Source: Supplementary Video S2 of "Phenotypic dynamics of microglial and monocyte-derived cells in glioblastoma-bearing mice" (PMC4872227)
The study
The authors graft a spheroid of GL261-DsRed mouse glioma cells into the cortex of immunocompetent LysM-EGFP//CD11c-EYFP reporter mice and follow immune cells through a cranial window, combining live two-photon imaging with flow cytometry and immunostaining.

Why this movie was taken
It is one of the fast time-lapses made to look at the behaviour of the fluorescent immune cells in the tumour, here 28 days after grafting, in a live anaesthetised mouse. Red: DsRed tumour cells. Green: LysM-EGFP cells (peripheral myeloid cells, such as monocyte-derived cells and neutrophils). Yellow: CD11c-EYFP cells (a subset of microglia, and dendritic cells). Single panel; the arrow marks a CD11c-EYFP cell and the arrowhead a LysM-EGFP cell. One frame per second, 300 frames, clock from 00:00 to 04:59 min. A scale bar is drawn, but its length is missing from the available caption (20 µm in the companion movies).

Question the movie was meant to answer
What do the marked CD11c-EYFP and LysM-EGFP cells do among the tumour cells over about five minutes, in position and in shape?

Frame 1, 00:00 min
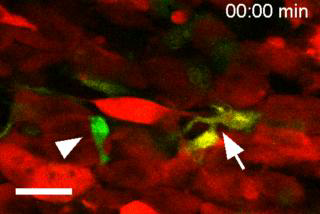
Four weeks after grafting, this glioma is a dense tissue of DsRed tumour cells into which the host's myeloid cells have worked their way. The tumour cells lie packed with narrow dark gaps between them; their uneven DsRed probably reflects both expression and depth in the optical section. One bright, spindle-shaped tumour cell tapers at both ends, a form that fits growth or migration along its neighbours.

Two immune populations share this space. LysM-EGFP reports peripheral myeloid cells, recruited from blood, which in other tissues crawl by actin-driven protrusion at the front and actomyosin contraction at the rear. CD11c-EYFP reports a microglial subset or dendritic cells, and a single frame cannot separate these; microglia typically keep their soma in place while their processes survey the surroundings.

The marked LysM-EGFP cell is already polarised, with a broad body beside the spindle-shaped tumour cell and a thin extension ending in a small knob, possibly a trailing uropod, though its direction is still unknown. The marked CD11c-EYFP cell is branched, its arms curving around a dark space that could be an unlabelled cell, a gap or a forming cup. Its two bright masses may be one cell or two in contact. Five minutes at one frame per second should separate crawling from surveying in place.

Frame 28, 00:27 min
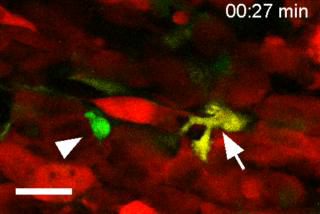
Both myeloid cells remodel within half a minute, while the tumour cells around them hold their places. The LysM-EGFP cell draws in its knobbed extension by about 22 s, and as the last of it disappears a blunt lobe buds from the opposite pole, beside the spindle-shaped tumour cell. This order fits a trailing uropod pulled in by actomyosin, with actin polymerisation pushing out a new front. The body has hardly advanced, however, so this could also be probing or repolarisation.

The CD11c-EYFP cell works through its branches. Its lower mass fans into a ragged foot by about 14–18 s, then narrows to a point, as its bright content shifts into the foot, probably cytoplasm flowing into a protrusion. A continuous neck to the main body now favours one cell over two. The far end of that body draws in by about 4 µm (if the bar is 20 µm), toward the branches, so the soma may be moving as well as reshaping. The dark space stays open, so no engulfment is evident. Slight focus drift may contribute, but cannot easily explain these opposing local changes.

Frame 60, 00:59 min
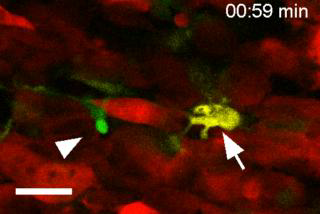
The LysM-EGFP cell now commits to its new front, strengthening the case for crawling over brief probing. Between about 32 and 48 s the bud broadens into a dimmer lobe along the tapered end of the spindle-shaped tumour cell. By 59 s this lobe is a long extension and the bright body behind it has shrunk, while the rear has scarcely moved. Rear contraction may be pushing cytoplasm into a narrow gap, but body and lobe together now give only about half the EGFP signal of 0:27. Part of the cell has therefore probably left the focal plane, passing over or under the tumour cell's tip.

The CD11c-EYFP cell withdraws its lower foot steadily to a short stub while its body becomes more compact and its upper arms curl around a small dark space. Such a loop could be a ruffle, a macropinocytic cup or folded branches. The larger dark space has lost its flank, making engulfment there less likely. A thin process persists, reaching toward a dim neighbouring cell; contact is unproven. The body's far edge draws in only another 1–2 µm, so reshaping outpaces displacement in this interval.

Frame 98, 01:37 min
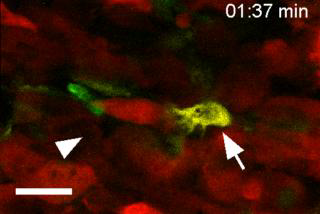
The LysM-EGFP cell completes the crawling step it had prepared: its rear now follows its front. The bright rear shrinks to a small knob by about 1:12 and is then drawn up, while from about 1:18 the leading end brightens and advances past the tip of the spindle-shaped tumour cell. By 1:37 the cell is a slim rod along this gap. Its total EGFP signal drops to about a fifth of the 0:27 value around 1:18–1:24 and then begins to recover, so it probably dips out of the focal plane as it rounds the tip; rear contraction may drive the passage. If the bar is 20 µm, both ends moved about 7 µm in 38 s, fast amoeboid migration.

The CD11c-EYFP cell sends a pointed, then frayed protrusion toward the opposite end of the same tumour cell from about 1:18. The front advances about 6 µm, the far edge follows by about 3 µm, and the dimmer oval in its body, probably the nucleus, shifts the same way. The soma is therefore moving toward the tumour cell, much as in crawling. The curled arms' dark space shrinks to a spot, fitting either a closing cup or merging folds; uptake is unproven. The tumour cells stay in place.

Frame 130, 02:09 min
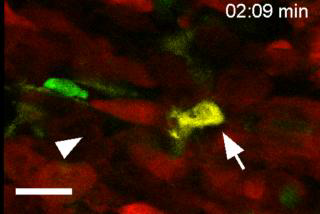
The LysM-EGFP cell now advances with front and rear together rather than in turn. At 1:37 its rear knob still sits at the tip of the spindle-shaped tumour cell, joined to the body by a narrow waist. The knob fades and is drawn in by about 1:53, probably pulled through the gap by actomyosin. The cell then clears the tip as a compact body with a small rear knob, its front reaching a thin, dim process. If the bar is 20 µm, both ends moved about 8 µm in 32 s, a pace compatible with neutrophils or fast monocytes. Its signal more than doubles while the tumour cells dim, so it is probably coming back into the focal plane.

The CD11c-EYFP cell keeps shifting toward the spindle-shaped tumour cell, its far edge following by 2–3 µm. From about 1:45 its front splits into a fork whose two arms, the lower one gaining a bright tip, partly encircle a dim DsRed patch about 3 µm wide near that tumour cell's end. This could be probing, wrapping or the start of a phagocytic cup; the ring is not closed in this plane, so no uptake is shown. The small dark spot blurs by about 1:48, but a shallower one shows near the same place by 1:59, so lasting closure is unproven.

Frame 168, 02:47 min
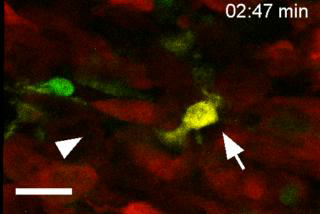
The LysM-EGFP cell slows after its run, so its movement looks stop-and-go. It pushes a narrow tip about 2 µm further along the dim process by about 2:15–2:22 (if the bar is 20 µm), then stalls, while the rear keeps closing in and comes almost to rest by 2:34. The body rounds up as the tip thins and fades by 2:47. Rear contraction has probably outlasted protrusion, perhaps at a tight gap or while the cell samples its neighbour, although its dimming could also mean it is leaving the focal plane.

The CD11c-EYFP cell lets go of the tumour-cell edge and redistributes its branches. It withdraws the upper arm of its fork by about 2:22, and the DsRed patch stays where it was, so this embrace ended without visible capture. The lower foot spreads, and from about 2:28 a ragged process rises at the opposite pole, toward a dim CD11c-EYFP neighbour. The body now compacts from both sides and its centre nearly stops, so the earlier shift toward the tumour cell gives way to remodelling in place. The dimmer oval inside it is probably the nucleus, though a vacuole is possible.

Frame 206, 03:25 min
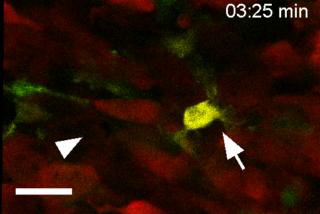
The LysM-EGFP cell ends its pause and again protrudes first and empties its rear afterwards. The body stays rounded while its rear creeps forward until about 3:00. From about 2:55 a dim extension pushes ahead, swelling into a lobe by 3:06 that joins the body through a narrow waist. The body then shrinks to a small knob by 3:19 and is drawn in by 3:25. This hourglass could mark a squeeze through a tight gap, but the lobe gains only about a quarter of the signal the body loses, so the cell is probably also slipping out of the focal plane. If the bar is 20 µm, the rear advances about 10 µm, mostly after 3:06. The thin strand behind was partly there before, so it need not be a tail.

The CD11c-EYFP cell now keeps its soma in place while it trades branches. Its lower foot thins to a faint ragged process, a dim fan spreads from the opposite side from about 3:06, and the process toward its neighbour becomes a more continuous strand. Contact remains unproven. Branch turnover around a resting body would suit a microglial cell, but the earlier displacement of that body fits a dendritic cell better.

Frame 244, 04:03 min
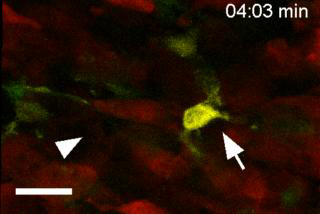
The LysM-EGFP cell reaches the end of its visible track: its body shortens close to the field edge by about 3:38, and only a dim patch remains from 3:44. Some signal reaches the edge, but the patch then lingers just inside it and never brightens there. The cell has probably sunk largely out of the focal plane, and may also have crawled partly beyond the field. The thin strand stays after the body withdraws, and its distal segment looks more EYFP-like. It is therefore probably a CD11c-EYFP process that the migrating cell followed, rather than its tail.

The CD11c-EYFP cell holds its soma in place and consolidates its branches. Its dim fan gathers into one tapered process by 3:57, while its lower foot narrows to a slender branch and fine filopodium-like spikes appear under the soma from about 3:44. The root of the process toward its neighbour thins by about 3:38, then broadens again by 3:57, so that branch is renewed rather than lost. Local actin turnover probably drives this, with no sign of uptake.

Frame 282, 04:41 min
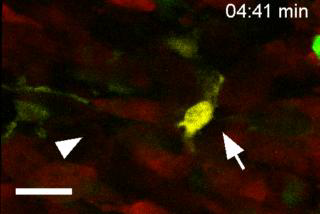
The CD11c-EYFP cell swaps branches again, dismantling the side it had just built up. Its tapered process shortens from about 4:09 and is gone by 4:22, leaving at most a faint strand, and the soma rounds into a compact oval as the lower foot shrinks. The withdrawn cytoplasm has probably returned to the body, which would help explain why its dim, probably nuclear oval becomes less distinct, though a focus change could do the same. Short spikes then sprout from the lower pole by 4:35, and the upper process condenses along one edge into a strand with a bright tip. That tip points beside the dim neighbour, which weakens the case for stable contact.

The last trace of the marked LysM-EGFP cell fades by about 4:16, while the EYFP-like strand stays, supporting a separate CD11c-EYFP process. A second, very bright LysM-EGFP cell enters at the opposite edge from about 4:16, advances until about 4:35, then pauses beside a tumour cell, so motility is not unique to the marked cell.

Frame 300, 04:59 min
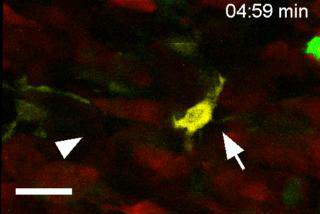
The CD11c-EYFP cell ends the movie building new protrusions around a soma that now barely moves. The short spikes at its lower pole grow into a protrusion directed toward the spindle-shaped tumour cell, which frays into a fork by about 4:47–4:50; by 4:59 it is a broader lobe with an upturned tip. The veil along its upper process thins, leaving a slender, pointed strand. Local actin assembly probably drives the new lobe as cytoplasm leaves the body, which would fit the dim central oval becoming distinct again. That oval's return favours a nucleus over a vacuole, though a slight focus shift could also reveal it.

The second LysM-EGFP cell resumes its advance, moving about 2.5 µm if the bar is 20 µm and pushing out a blunt point by 4:59.

Over five minutes, then, the marked LysM-EGFP cell migrates away in steps, while the CD11c-EYFP cell first shifts its whole body by about 10 µm, partly embracing a tumour-cell edge, and from about 2:20 mainly reshapes in place. In other work, brain cells identified as dendritic cells both remodel within minutes and displace their bodies faster than 2 µm/min (PMC3567047). That fits this cell better than a resident microglial cell with a fixed soma, without proving identity. No uptake was shown.

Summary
In this glioma, two host myeloid cells move differently among tumour cells that hold their places over five minutes. The marked LysM-EGFP cell migrates in steps. It draws in a knobbed extension and buds a new front (by 0:27), extends a lobe past the spindle-shaped tumour cell's tip (0:59), and draws up its rear (1:12–1:37). It runs on, pauses (about 2:22–2:50), advances again through an hourglass form (3:06–3:25), and fades near the field edge (3:38–4:16). Actin-driven protrusion and rear actomyosin contraction probably alternate.

The CD11c-EYFP cell both moves and remodels. It starts spread and branched, loops its arms around a small dark space (0:59), and shifts its body toward the spindle-shaped tumour cell until about 2:20. On the way its front forks around a small DsRed patch (about 1:45–2:15), then releases it. From 2:47 it trades branches around a compact, nearly resting body. A second LysM-EGFP cell enters from 4:16. No uptake was evident.

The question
The movie answers this clearly for movement and shape, but only partly for function and identity. The LysM-EGFP cell leaves the imaged plane, cycling between elongated, hourglass and rounded forms (0:00, 0:59, 2:47; only a dim patch at 4:03). If the bar is 20 µm, it covers roughly 30 µm in under four minutes, including pauses. Its signal falls to about a fifth near 1:20, returns by 2:09 and is lost again after 3:06, while the CD11c-EYFP signal changes little, so it probably weaves in depth. Its final loss is probably mostly by depth too.

The CD11c-EYFP cell stays in the area, but its soma is not fixed: its far edge retracts about 14 µm and its centre moves about 10 µm by 2:47, roughly 4 µm/min, against tumour landmarks that move about 1–2 µm. Afterwards the body shifts by only 1–2 µm while branches grow and retract (2:47, 4:03, 4:59). The authors' legend also notes the moving soma and calls the cell most probably a dendritic cell. In their day-21 companion movie, somata of the CD11c-EYFP microglia keep within a few micrometres over ten minutes. DsRed fades by more than half, and changes in focus may distort some shapes. One cell per marker cannot establish population behaviour.

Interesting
First, the LysM-EGFP cell travels along a thin EYFP-like strand that is visible beforehand and persists at 4:59. Another myeloid cell's process might guide it, or both may follow a vessel or matrix fibre. I am fairly sure of the alignment, unsure of guidance. Z-stacks with vessel and collagen labels, many tracks and strand ablation would test this.

Second, the CD11c-EYFP cell switches from moving its body to branching around a resting one at about 2:20. In other work, brain dendritic cells combine rapid reshaping with body displacement above 2 µm/min (PMC3567047), so a dendritic cell pausing to scan is plausible. I am confident of the switch, moderately of the identity. A microglial lineage reporter with long tracks of many CD11c-EYFP cells would test it.

Third, the switch follows an incomplete embrace of a DsRed patch about 3 µm wide near the spindle-shaped tumour cell (1:45–2:15), which stays behind when the arm withdraws. The cell could be testing the tumour surface, or attempting and abandoning a bite of it. I am fairly sure of the fork, unsure of its purpose, because a single plane cannot show closure. Fast volumetric imaging with membrane and actin reporters would distinguish contact, wrapping and uptake.

